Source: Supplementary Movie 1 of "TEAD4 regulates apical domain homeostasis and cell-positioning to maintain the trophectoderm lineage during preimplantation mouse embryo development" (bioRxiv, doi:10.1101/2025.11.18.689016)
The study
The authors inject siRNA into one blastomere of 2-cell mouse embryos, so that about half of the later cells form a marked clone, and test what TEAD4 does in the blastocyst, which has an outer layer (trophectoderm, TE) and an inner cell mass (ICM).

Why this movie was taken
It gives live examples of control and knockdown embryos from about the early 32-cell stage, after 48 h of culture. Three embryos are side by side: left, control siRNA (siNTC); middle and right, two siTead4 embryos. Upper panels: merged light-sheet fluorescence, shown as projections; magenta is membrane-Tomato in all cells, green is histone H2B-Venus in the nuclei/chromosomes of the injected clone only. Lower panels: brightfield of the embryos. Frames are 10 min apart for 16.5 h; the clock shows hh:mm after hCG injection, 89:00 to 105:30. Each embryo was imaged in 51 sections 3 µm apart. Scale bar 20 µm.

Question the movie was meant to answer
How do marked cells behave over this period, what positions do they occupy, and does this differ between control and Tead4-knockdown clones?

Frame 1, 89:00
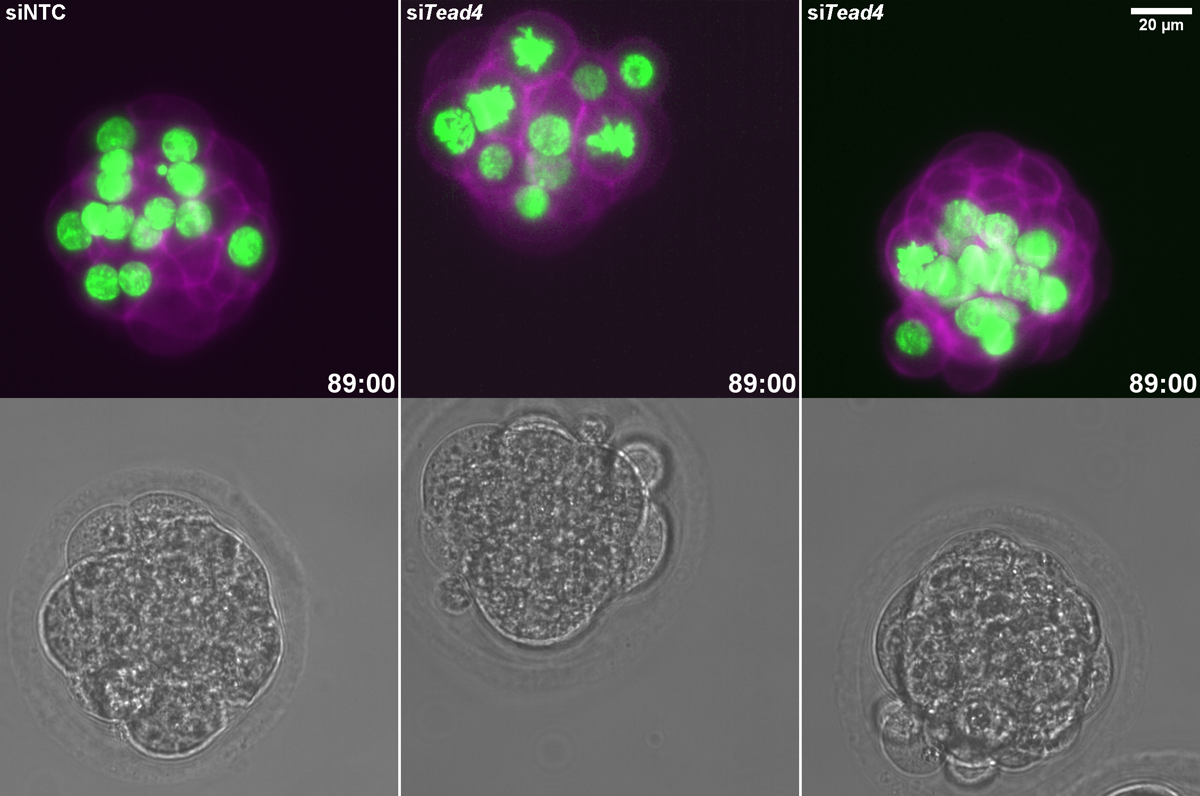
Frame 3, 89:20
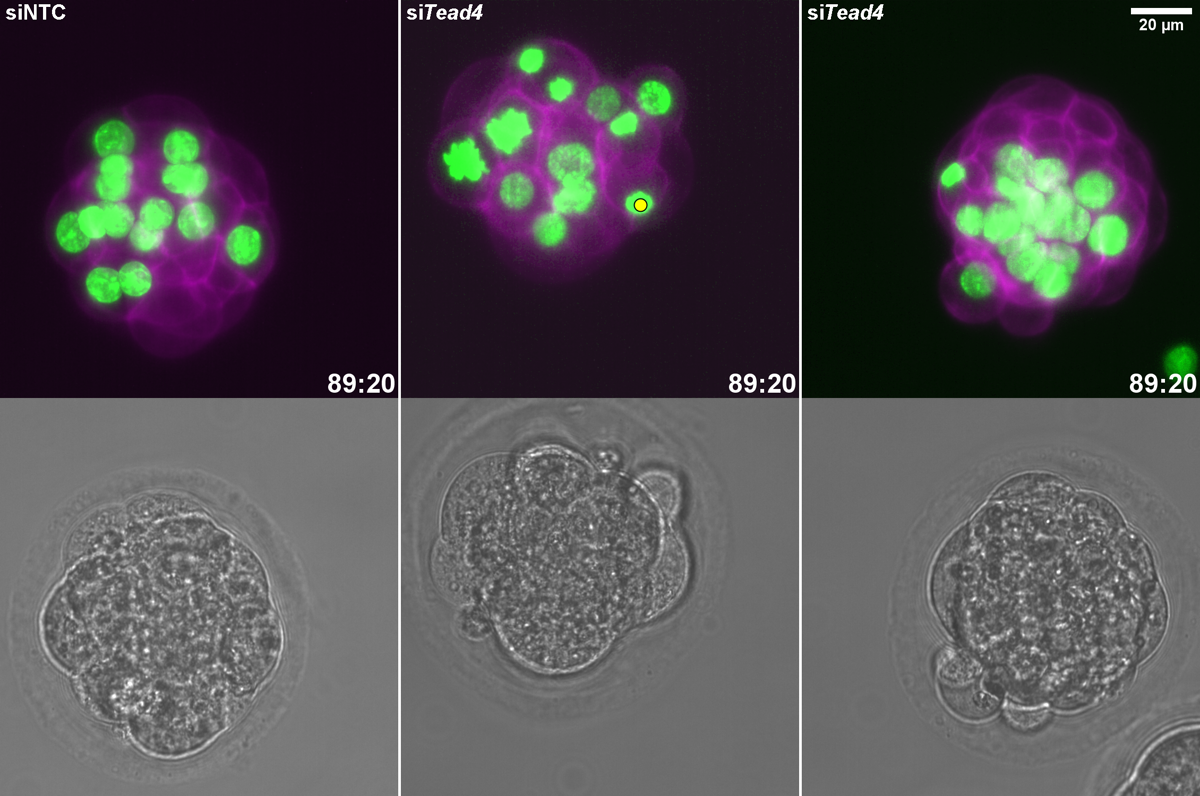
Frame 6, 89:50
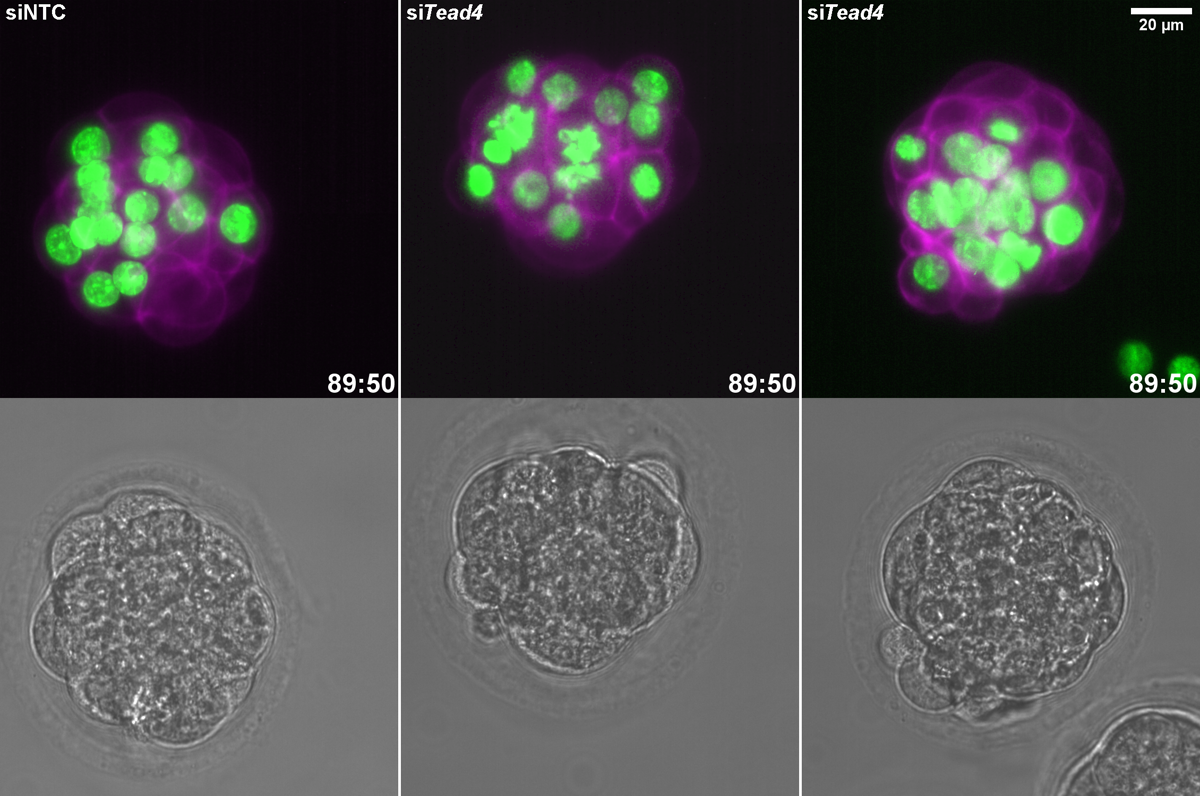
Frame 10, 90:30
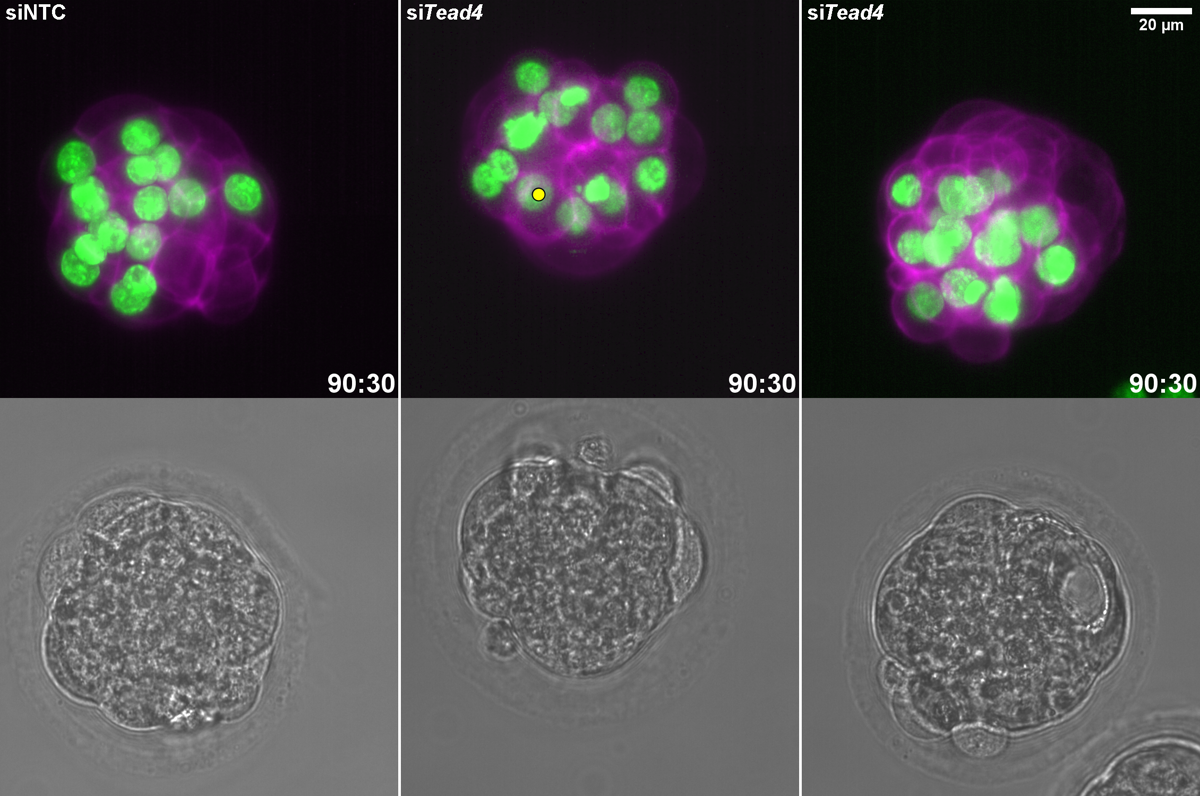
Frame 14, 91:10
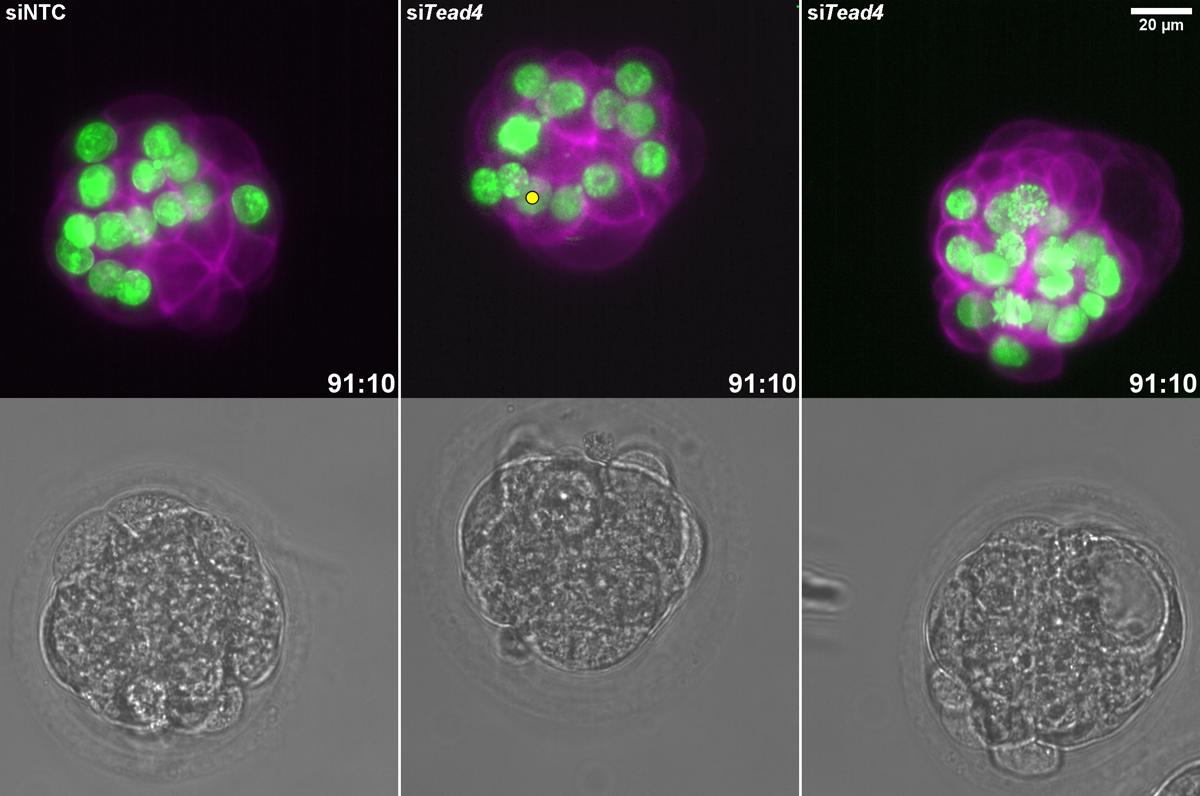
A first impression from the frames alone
A marked cell stays condensed for at least 230 minutes, then divides and leaves a chromatin speck between its daughters. Seen: the chromosomes are already condensed at 89:00, are scattered at 92:50 and separate by 93:00, while neighbours divide normally. Most control divisions take about 20-30 minutes. Established: such a long delay usually means the spindle checkpoint is unsatisfied. Inference: congression or attachment was faulty in this one cell, and the speck is a lagging chromosome or fragment. An effect of TEAD4 loss on mitotic fidelity is possible. Phototoxicity or injection damage is equally open, because the right knockdown embryo shows nothing as long.

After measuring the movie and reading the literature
One knockdown cell stuck four hours in division
In one of two filmed Tead4-knockdown mouse embryos, one marked cell kept its chromosomes condensed for almost four hours before dividing untidily, and a second cell later stayed condensed for about seven hours, while seven control divisions that could be timed took roughly 20 to 60 minutes; the cause is untested.

The cause is untested: no spindle reporter, no nuclear marker in uninjected cells, and only one control and two knockdown embryos. What follows is a confirmed event in one embryo.

A marked cell in the middle siTead4 embryo is already in mitosis when the film starts and stays there for at least 230 minutes. The condensed mass is followed in every frame from 89:00 to 92:50. Toward the end some chromosomes lie away from it; at 93:00 it separates with fragments trailing, and a speck stays between the daughters for several frames. A touching neighbour divides by frame 5 and decondenses, so this is not a row of overlapping mitoses. The signal is clipped, so the internal arrangement cannot be judged.

Seven control mitoses that could be timed took about 20-60 minutes; four others in the same knockdown embryo took about 40-70. These ranges overlap, were read unblinded, and cover only part of the control film. An automatic tracker recovered the cell but also gave false long tracks in the control, so it supports no group difference. Published mouse blastocyst mitoses average about 50 minutes.

The first reading missed a second marked cell in this embryo, condensed from about 98:25 to 105:30. Its end is ambiguous: late separation or death is possible. Both cases are in one of two knockdown embryos.

Faulty congression fits the first cell; checkpoint activity is inferred, and embryo checkpoints are reported weak. TEAD4 is one possible cause among injection damage, abnormal ploidy (known to prolong embryo mitosis), light and poor embryo quality. Light is unlikely to have begun the first delay, which is present in the first frame.

The source does not discuss mitotic delay in the passages read. It does contain the division. The movie dots one daughter as internalising, and Embryo 3 in Fig. S5, matched by its 6:20 final count, has an outer cell that first divides near frame 25 and whose daughters are both later marked apoptotic. Assigning that branch to this cell is inference; the nuclei overlap too much to follow the daughters independently. Control trees also contain apoptosis, so one pair of deaths is not evidence for a chain.

Chromosome errors in mouse blastocysts are known (PMC7618924), and a Hippo-related knockdown gives division defects. The published version reports more apoptosis but no proliferative component. This is a new case of a known kind. The useful next step is to time mitoses in the existing 16 control and 6 knockdown recordings.

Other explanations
1. TEAD4 loss contributes to poor mitosis, about 0.15. For: 2 cases in a knockdown embryo, 0 of 7 timed control mitoses. Against: 1 embryo, most sister cells divide, 4 other timed mitoses there (40-70 min) overlap control (20-60), and the published version says proliferation is not part of the phenotype.
The next three share the 0.8 and can overlap.
2. Phototoxicity. For: blue light prolongs mitosis in human RPE1 cells. Against: A is condensed in the first frame and the control filmed alongside divides; light before frame 1 is unknown and light could contribute to B.
3. Tetraploid or abnormal cell. For: tetraploidy prolongs mitosis in mouse embryos; the mass looks large by eye. Against: clipping prevents a DNA-content measure, so untested.
4. Injection or H2B-Venus overload. For: strong early Venus. Against: control had the same mRNA; dose per embryo unknown.
5. Successive mitoses overlapping in projection: rejected for A by continuous shape, about 0.03.
6. Dying cell rather than mitosis: rejected for A, whose daughters reform nuclei; open for late B.

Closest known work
Nearest: PMC7618924 (opened, passages). Light-sheet of mouse and human blastocysts: mitosis about 50 min, misaligned and lagging chromosomes, slippage in 3 of 255 mouse trophectoderm divisions. Same kind of error. What is left as new: only the hours-long delay in two Tead4-siRNA cells of one embryo.
PMC6811537 (opened, passages): tetraploidy prolongs mitosis through the checkpoint and causes errors in mouse embryos; different cause.
PMC10965688 (opened, passages): weak checkpoint in zygotes and 2-cell mouse embryos; arrest up to 10 h under drug; cites work that morula and blastocyst cells ignore lagging chromosomes, which speaks against a simple checkpoint reading.
PMC7527741 (opened, passages): knockdown of the Hippo-related gene Wwc2 by siRNA gives micronuclei and division defects; controls almost none. Different gene.
PMC10620154 (opened, passages): light prolongs mitosis in human RPE1 cells.
PMC13641924 (opened, passages): published version of the source; more apoptosis in marked clones, no proliferative component; no mitotic delay in the passages read.
PMC3123354 (abstract only): checkpoint proteins in mouse preimplantation mitosis.

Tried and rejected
Automatic counting of long mitoses: false long tracks in siNTC, not used. Following speck and daughters by eye to frame 89: nuclei overlap after about frame 48, so their fate rests on the source tree. Repeated frames and projection overlap as causes: rejected for A. Searches for TEAD4 in mitosis or segregation: no such paper in this collection; absence here is weak evidence. A last search on mitotic surveillance did not run.

